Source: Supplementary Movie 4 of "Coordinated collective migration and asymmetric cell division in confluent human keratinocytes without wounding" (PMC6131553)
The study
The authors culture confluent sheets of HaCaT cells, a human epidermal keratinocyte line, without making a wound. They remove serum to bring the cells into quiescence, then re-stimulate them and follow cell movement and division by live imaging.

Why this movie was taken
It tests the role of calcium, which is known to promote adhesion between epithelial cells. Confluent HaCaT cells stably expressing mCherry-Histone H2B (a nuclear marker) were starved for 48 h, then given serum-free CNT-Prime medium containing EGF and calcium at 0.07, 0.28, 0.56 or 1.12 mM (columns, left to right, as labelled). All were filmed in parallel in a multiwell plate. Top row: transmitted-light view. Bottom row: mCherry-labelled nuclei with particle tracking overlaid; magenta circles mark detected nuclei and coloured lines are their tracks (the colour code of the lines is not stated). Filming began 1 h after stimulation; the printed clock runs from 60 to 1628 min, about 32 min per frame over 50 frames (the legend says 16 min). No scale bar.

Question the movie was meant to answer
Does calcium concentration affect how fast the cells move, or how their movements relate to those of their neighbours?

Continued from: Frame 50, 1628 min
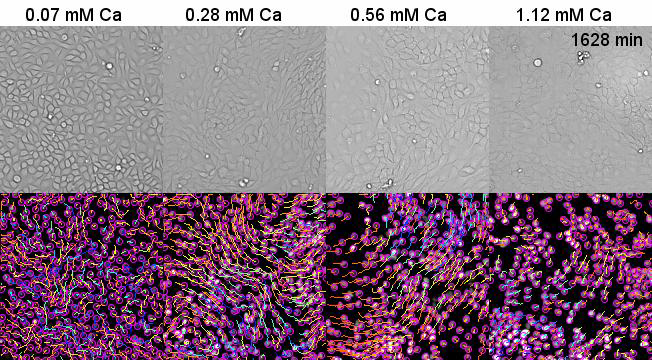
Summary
Serum-starved, confluent HaCaT sheets given EGF in serum-free medium migrated without a wound. EGF receptor signalling probably drives protrusion, while calcium-dependent cadherin junctions let cells pull on one another and share a heading; neither was imaged. For about four to five hours the sheets barely moved (about a seventh of a nuclear diameter per 32 min at every calcium level), while at 1.12 mM nuclei gathered into a dense band and then spread again. All wells then accelerated between about 350 and 600 min to roughly 0.7-0.9 nuclear diameters per 32 min. Long-range order followed in sequence: a broad 1.12 mM flow by 764 min, a joined 0.56 mM stream by about 1080 min and a field-wide 0.28 mM stream by about 1470 min. Vortices appeared at 0.56 mM (828 min), 1.12 mM (892 min) and 0.28 mM (clearest at 956-1020 min), then opened into streams. Cells at 0.07 mM kept travelling along short-range, crossing paths. From about 1340 min the 1.12 mM cells slowed to little more than a third of their fastest steps while keeping a common heading. Crowded patches and nucleus-poor areas came and went without an evident tear. A few probable divisions could be resolved.

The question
Largely answered for these fields. Calcium affects how movements relate to neighbours, in a graded way: around 1080-1180 min the heading correlation between nuclei five to eight diameters apart is about 0 at 0.07 mM, 0.05 at 0.28 mM (where rotation lowers it), 0.65 at 0.56 mM and 0.7 at 1.12 mM. It reaches about 0.5 at 0.28 mM only near the end. Speed differs little: all wells start at a similar time and reach similar peak steps. Only late do they diverge, with strong slowing at 1.12 mM and milder slowing at 0.07 mM, seen in cell texture as well as in tracks. Two limits matter. There is one field per condition, although starting nuclear counts are similar. And low calcium is not an absolute bar: in the paper's density movie at 0.07 mM, cells at 2,284 per mm² do develop shared motion after about 1,180 min. The printed clock (32 min per frame) and legend (16 min) disagree; the density movie shows the reverse mismatch, so the two legends are probably swapped and the clock is right.

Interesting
1. The sheets wait for hours before moving, and only at 1.12 mM do they visibly gather first. In HaCaT sheets given serum, contractile forces burst within minutes and displacement begins at 5 to 8 h (PMC9371707); high calcium may let that tension act across the sheet. The delay is certain, the mechanism is not. Test: traction microscopy across the calcium series, with a Rho-kinase inhibitor.

2. Vortices and streams interconvert, as at 0.28 mM (ring at 1020 min, fan by 1148 min, brief arcs at 1500 min). Flow in a sheet without nearby edges may be inherently unstable. The conversion is fairly certain, its cause is not. Test: velocity-field mapping in larger fields, with α-catenin depletion or E-cadherin blockade.

3. Late slowing at 1.12 mM is real, but its cause is open. High calcium drives keratinocyte differentiation through E-cadherin complexes (PMC4909930), so maturing junctions might brake the sheet; fading EGF signalling or local crowding could look alike. Confidence in the cause is low. Test: late EGF addition or calcium reduction, an ERK reporter, and involucrin or keratin 1 staining.

